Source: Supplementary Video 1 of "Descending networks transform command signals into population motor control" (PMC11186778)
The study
The authors optogenetically activate small sets of DNs, each reported earlier to trigger a behaviour, in tethered adult female flies, and record other DNs and behaviour.

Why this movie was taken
GCaMP6s (Dfd-LexA) reports calcium in DNs with cell bodies in the gnathal ganglia. Their axons are imaged by two-photon microscopy (about 16 Hz) in cross-section in the cervical connective; dorsal is up. CsChrimson is in the stimulated DNs. Parts: (1) DNp09, (2) aDN2, (3) MDN, (4) control without DN driver, (5) DNp09 (left) and control (right), three flies each, with the nerve cord cut at T1. Top (all panels in part 5): trial-averaged ΔF/F, blue negative, green near zero, red positive. Bottom, parts 1-4: infrared side views of the fly on a spherical treadmill; the four views are probably separate trials (not stated). In part 5 flies hang freely; the top of control fly 1 lies outside the connective, where motion correction is under-constrained. Red circle: laser on (640 nm, neck, 5 s). No clock or scale bar is visible in the frames supplied.

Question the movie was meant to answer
Does the activity of other DNs, and behaviour, change during stimulation, and does any neural change depend on the nerve cord?

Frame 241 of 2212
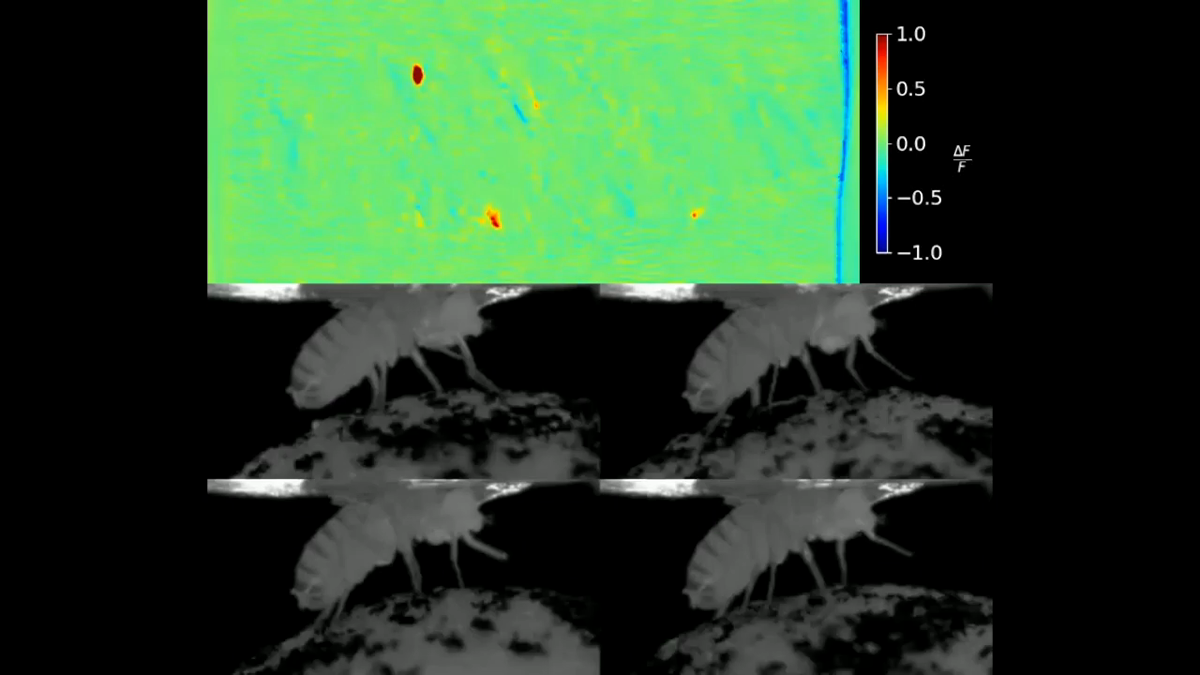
Descending neurons carry commands from the fly's brain to the motor circuits of its nerve cord. Their axons run together through the cervical connective, so one cross-section samples many of them. Here, GCaMP6s reports calcium, and so roughly spiking, in axons from gnathal ganglion DNs. CsChrimson lets red light drive a few chosen DNs, which the title card for this part names as DNp09. In earlier work, driving DNp09 produced running or freezing, depending on the fly's state (PMC6135764). The test is whether those few cells act alone on the nerve cord or also recruit other DNs, and whether the behaviour changes with them.

No laser marker is showing, and most of the connective sits near its baseline calcium. One dorsal axon is at the top of the scale, with two smaller active sites ventrally, so apparent activity is confined to a few axons. Because this is a trial average, their calcium must be high in many trials or very high in a few. GCaMP6s decays slowly, so one frame cannot separate ongoing activity from the tail of an earlier response. The strong decrease along one lateral edge is probably a registration artefact rather than inhibition.

Below, the flies have different leg postures, some with a foreleg held forward off the ball, so they share no common step phase; a still cannot show whether they are walking.

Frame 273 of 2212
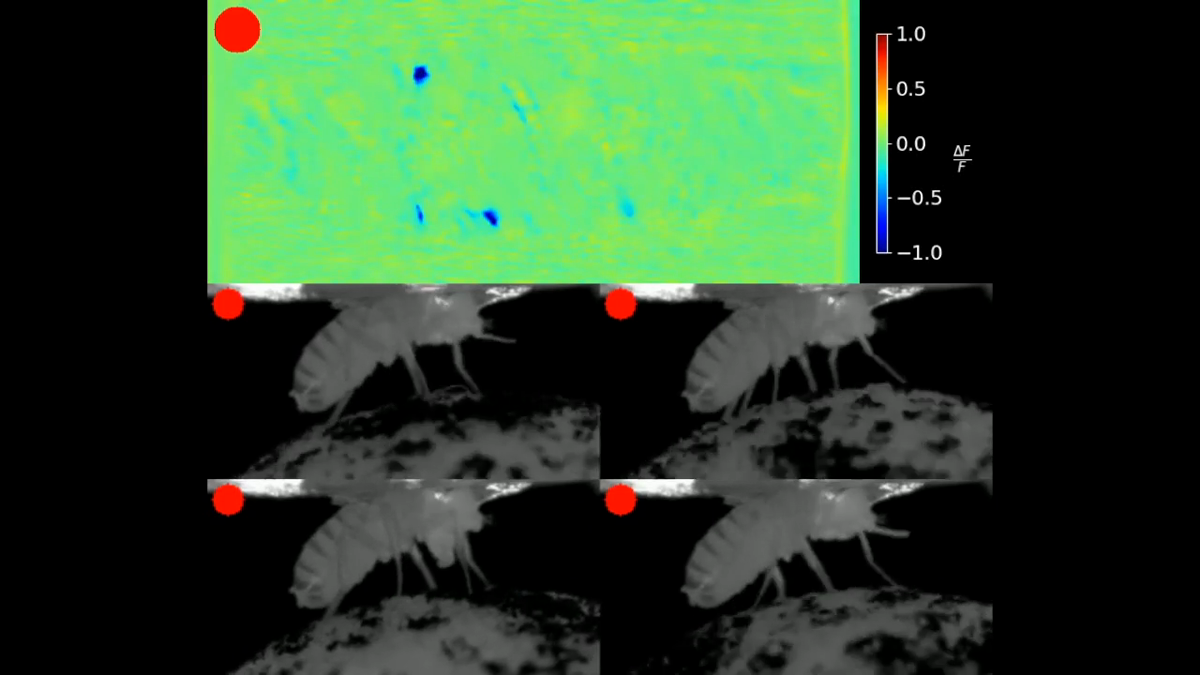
The descending neurons lose their few calcium peaks before the stimulus arrives, so this change is not a response to it. The dorsal site falls from the top of the scale through zero to strongly negative, and two ventral sites follow; all three are already negative before the laser marker appears. Part of this may be decaying GCaMP6s signal after spontaneous firing, judged against a baseline probably taken just before stimulation. Yet the dorsal site is briefly half high, half low side by side, as a slightly displaced axon would be, so my earlier reading of these spots as purely activity was too confident. The lateral edge decrease also fades, which fits a registration artefact.

The flies start from different states. Three are stepping, with leg postures and ball pattern changing; where the ball can be followed it turns toward the tail, as forward walking requires. The fourth comes to a near halt on an almost motionless ball and begins to extend its proboscis before the light. At this first laser-on view, no wider DN recruitment is visible. CsChrimson should depolarise the stimulated cells within milliseconds, but GCaMP6s reports recruited spiking more slowly, so its absence here is not yet evidence against recruitment.

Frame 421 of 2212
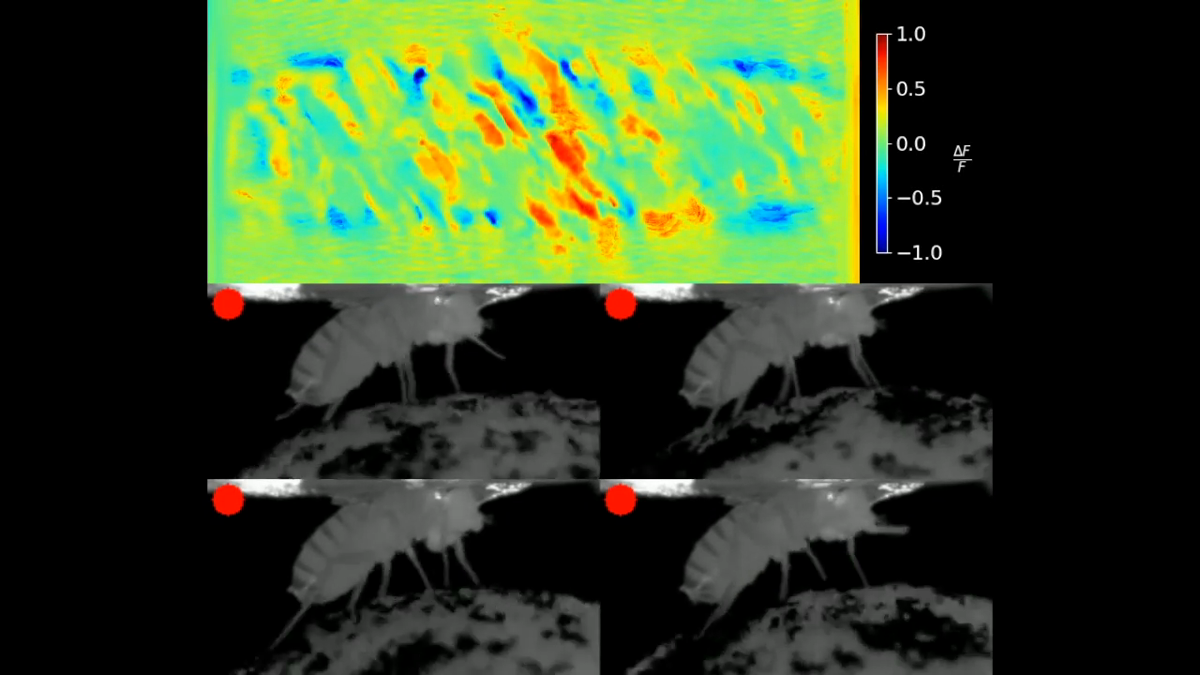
Many other descending neurons are now recruited alongside DNp09. GCaMP6s rises across the connective within the first second of light, covers about a fifth of the axon field above a ΔF/F of 0.3 by two to three seconds, and is only slightly weaker now, as the stimulus ends (the marker has just left the calcium panel but not the fly views). From other work, DNp09 cell bodies lie in the brain proper, so these gnathal-ganglion axons belong to other cells. The strongest rise is near the midline, with smaller sites on both sides. DNp09 probably excites these DNs within the brain, but feedback from walking, or a response to the light, could contribute.

The decreases at the dorsal and ventral margins on both sides could be reduced DN firing. But some rises and falls lie side by side as parallel stripes, so tissue displacement during movement probably adds to both signs, though strong rises cover about four times the area of strong falls.

The flies walk forward throughout: wherever the ball can be followed, it turns mostly toward the tail in all four views, often too fast to follow. The fly that had been standing sets off within the first second, so DNp09 probably started its walking; the other three were already stepping. None freezes, although DNp09 drive caused freezing in many freely moving flies (PMC6135764).

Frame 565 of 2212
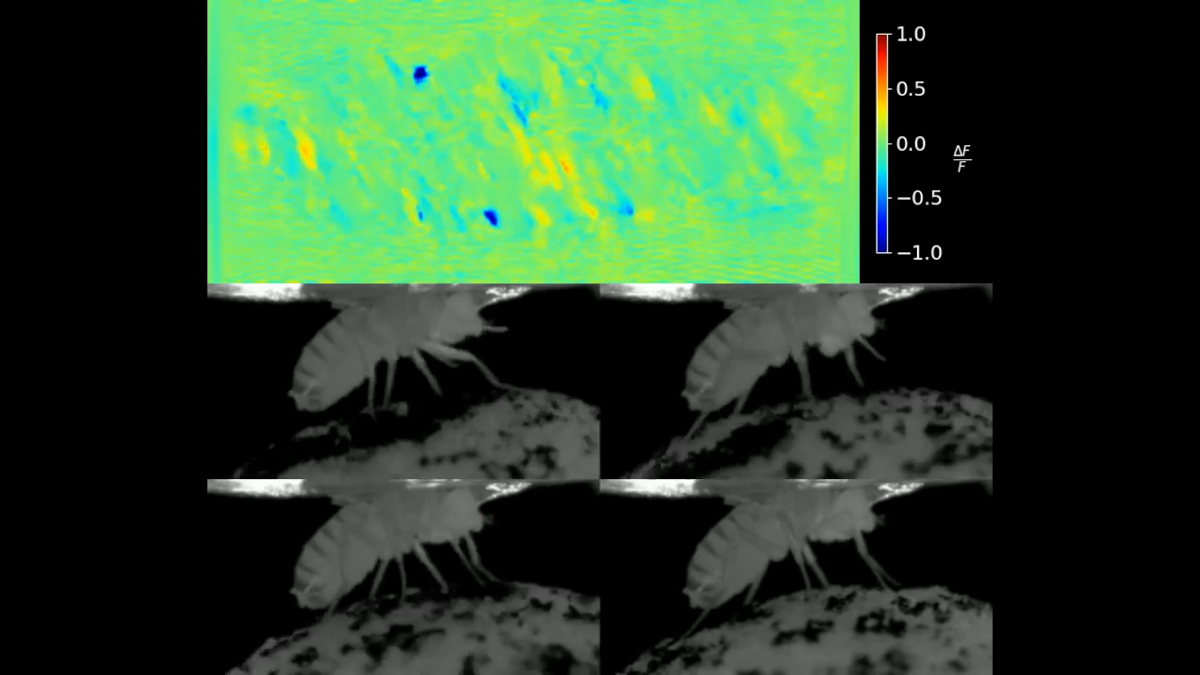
The recruited descending neurons return towards baseline once the light drive ends. Calcium stays high just after light-off, then the strongly raised area halves in a little over a second and is almost gone by five, leaving a weaker rise near the midline and small lateral sites. CsChrimson current should end far sooner, so slow GCaMP6s decay probably accounts for much of the tail; lingering spiking in the midline axons could add to it. In the first second the flies are still walking forward while calcium already falls, so walking alone probably does not sustain the recruitment.

The decreases at the margins fade alongside the rises, so they too follow the stimulus, whether through reduced firing or displacement. Two small, deep decreases persist. They were negative before the light and briefly pair with an increase, which fits shifted axons better than light-driven inhibition.

Walking winds down too: within about two seconds of light-off three of the four flies stand on a still ball. Two set off again after roughly one and a half to two seconds, and the third stays put and briefly extends its proboscis; the fourth walks on throughout. Stopping in three views soon after the drive ends supports DNp09-driven walking, although one fly had also been standing beforehand.

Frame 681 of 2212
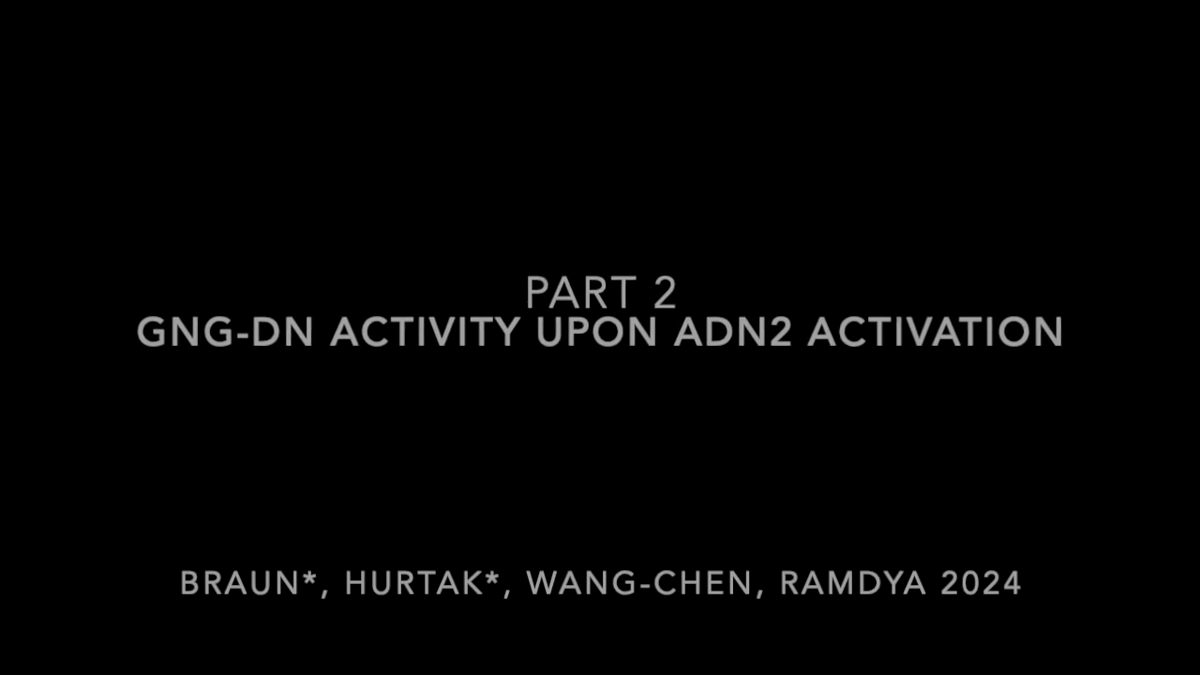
The descending neurons and the fly's behaviour are not visible here: a title card announces aDN2 stimulation, so nothing can be said yet about its effect. The DNp09 recording ended with weak GCaMP6s signal still near the midline, so its full return to baseline was not shown.

In earlier work, activating aDN2 drove antennal grooming, in which the forelegs sweep the antennae, rather than walking. aDN2 therefore offers a useful contrast. If gnathal-ganglion DNs are recruited according to which command neuron is driven, a different or smaller set of axons should respond. If the same axons rise just as broadly, a general response to light, arousal or movement becomes more likely. One caution is anatomical: aDN2 cell bodies lie in the posteroventral subesophageal zone (PMC4599031), so aDN2's own axons could be among those carrying GCaMP6s here. Grooming also moves the head and forelegs, so tissue displacement could again mimic rises and falls in calcium.

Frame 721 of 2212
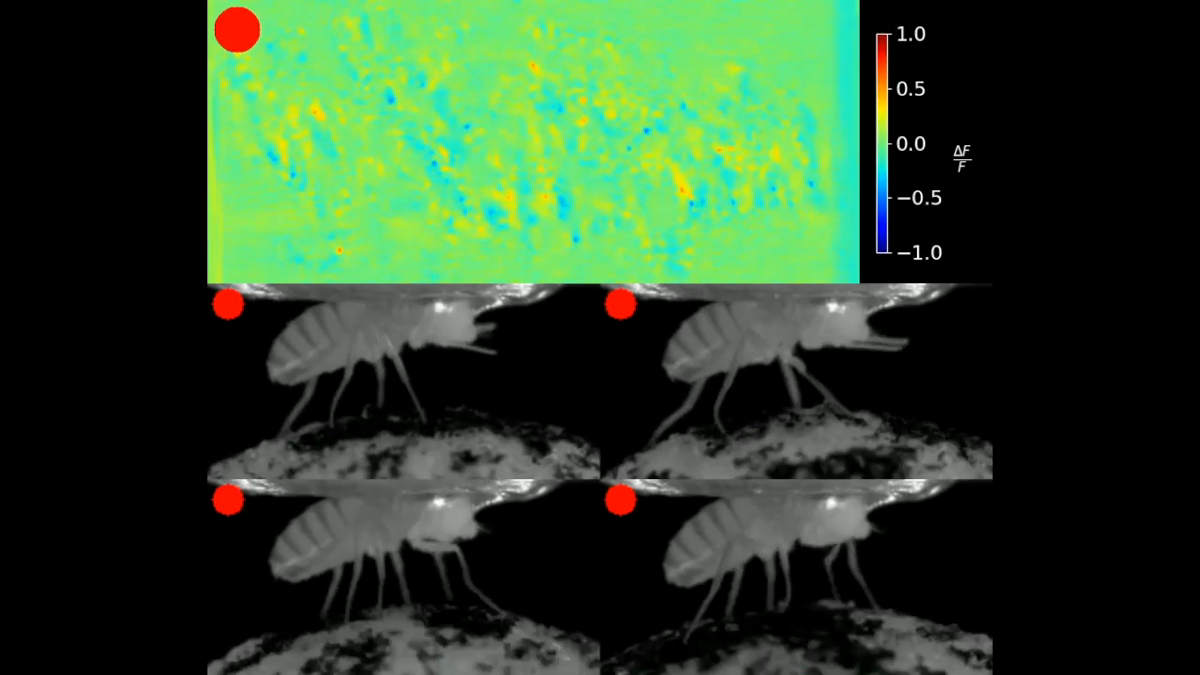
The descending neurons show no clear, broad recruitment just after aDN2 stimulation begins. Before the light, their calcium stays close to baseline apart from faint flicker and one small site. After onset, rises and falls appear together across much of the connective, in modest, fine-grained pairs lying side by side. Axons sliding sideways would produce such pairs, and both lateral edges change at the same moment, so much of this is probably tissue displacement, perhaps from a startle or the start of a head or foreleg movement. Some rises could still be real spiking, but GCaMP6s has had little time to report it.

Two flies now hold forelegs forward near the head, a posture compatible with aDN2-driven grooming. However, forelegs were also reaching forward before the light, while the flies stepped and turned the ball, and the other two flies have forelegs lowered. Sustained or repeated sweeps over the antennae would be stronger evidence that aDN2 has changed the behaviour.

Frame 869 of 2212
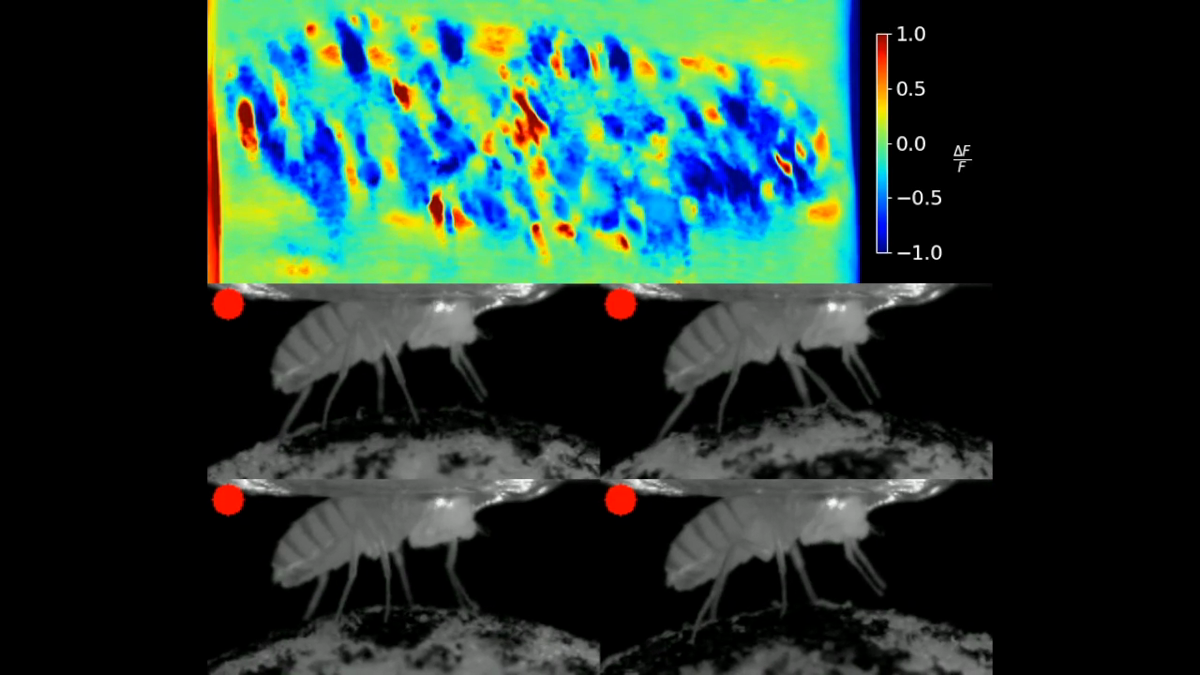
Stimulating aDN2 stops the flies walking and changes the descending neurons, but with fewer lasting rises than with DNp09. GCaMP6s climbs in a band near the midline and at scattered lateral sites over the first two seconds; the strongly raised area then shrinks by about half by light-off, though the strongest midline and lateral sites stay high (the marker has just left the calcium panel). This fits recruitment of a smaller group of DNs, but aDN2's own axons, whose cell bodies lie in the subesophageal zone (PMC4599031), could supply some of it.

Decreases deepen throughout, until nearly half of the axon field lies below −0.3. DNs active in walking may be falling quiet now that stepping has stopped, and slow GCaMP6s decay would make that loss gradual. But lower firing should rarely empty an axon of resting fluorescence, and some sites approach −1. The two lateral edges also shift in opposite directions, so displacement probably contributes heavily to both signs. Yet that shift is largely complete in the first second, while the decreases keep deepening as the limbs hold still, so it may not explain them all.

In all four views the ball comes to rest at light onset and stays still until light-off. Three flies raise paired forelegs to the head, two early and one later, then hold them lowered off the ball. This strengthens the case for aDN2-driven grooming, though stroking of the antennae is not resolved.

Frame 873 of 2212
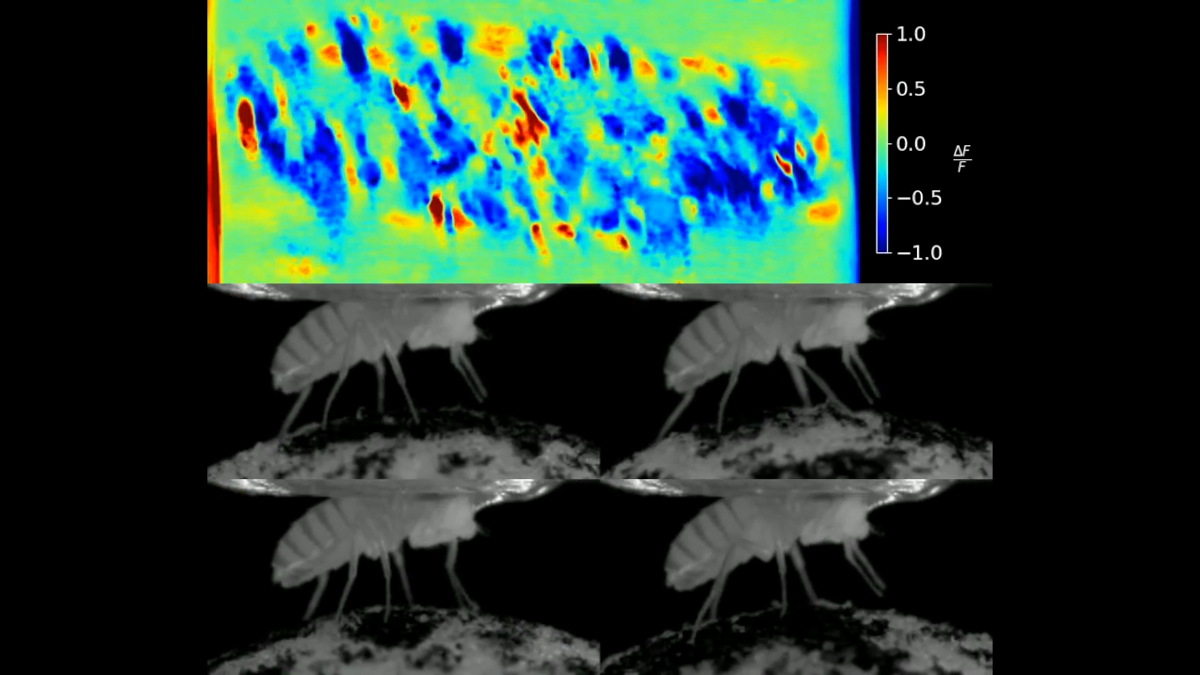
The aDN2 drive has just ended, but neither the descending neurons nor the flies have visibly responded yet. The laser marker has left the fly views and the bright laser glint on the head and neck has gone with it, confirming light-off. The mix of rises and falls across the connective looks the same, and three flies still hold paired forelegs off the ball while the fourth keeps its forelegs lowered to it.

This short interval, roughly a tenth of a second judged against the 5 s stimulus, cannot separate continued DN firing from residual calcium. CsChrimson current should fade within tens of milliseconds, whereas GCaMP6s takes much longer to decay. Imaging at about 16 Hz should have sampled the axons once or twice here, so the unchanged map probably reflects persisting signal rather than a stale image. The held forelegs likewise do not yet show that grooming commands outlast the light. The useful test comes next: displacement signals should vanish as the flies change posture, whereas true calcium rises should fade gradually.

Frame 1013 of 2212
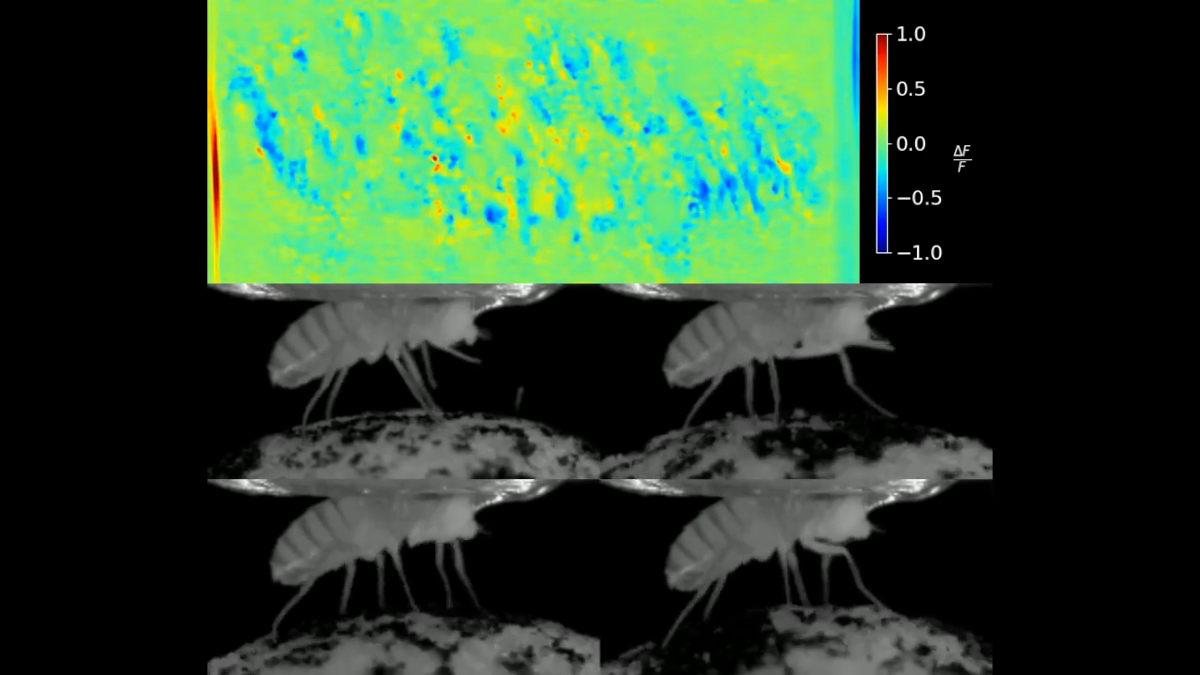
The descending neurons return towards baseline after aDN2 drive ends, and the flies leave their held grooming-like stance. GCaMP6s rises near the midline and at lateral sites shrink progressively over a few seconds, which fits slow calcium clearance after recruited firing stops. The decreases fade over a similar time and persist mainly at the two sides; DNs quieted during grooming could be resuming firing as stepping returns.

The test I proposed was too clean: averaging trials whose postures change at different moments would also make displacement fade gradually. One edge of the imaged field recovers alongside the axons, supporting some tissue resettling, although the opposite edge stays strongly positive, so edge and axon signals do not match fully.

The legs change stance and the ball shifts between several views, interspersed with pauses. Forelegs still reach forward, sometimes as a pair, but they also did so before stimulation, so lasting aDN2-driven grooming is not established.

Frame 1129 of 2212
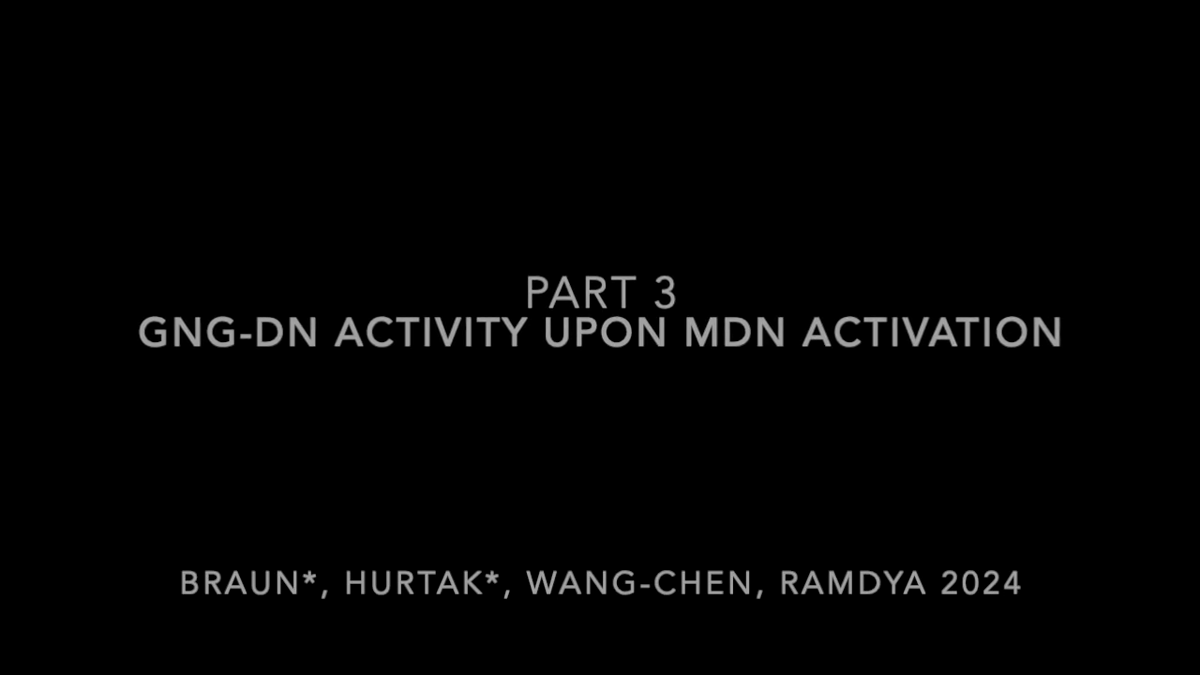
The descending neurons and the flies are out of view here: a title card announces MDN stimulation, so nothing can yet be said about its effect. The aDN2 recording ended with small GCaMP6s rises and lateral decreases still present, so its full return to baseline was not shown.

In earlier work, the MDNs, or moonwalker neurons, which are just two pairs of brain cells, drove backward walking. They help separate two explanations left open by DNp09. If stepping itself, through feedback from the nerve cord, recruits the gnathal-ganglion DNs, backward walking should also raise calcium broadly. If recruitment depends on each command neuron's connections within the brain, MDN could engage a different or smaller set even while the legs cycle vigorously. Behaviour should also be easier to read: a reversal of ball rotation at light onset would stand out from the flies' spontaneous stepping, though body movement could again displace the axons.

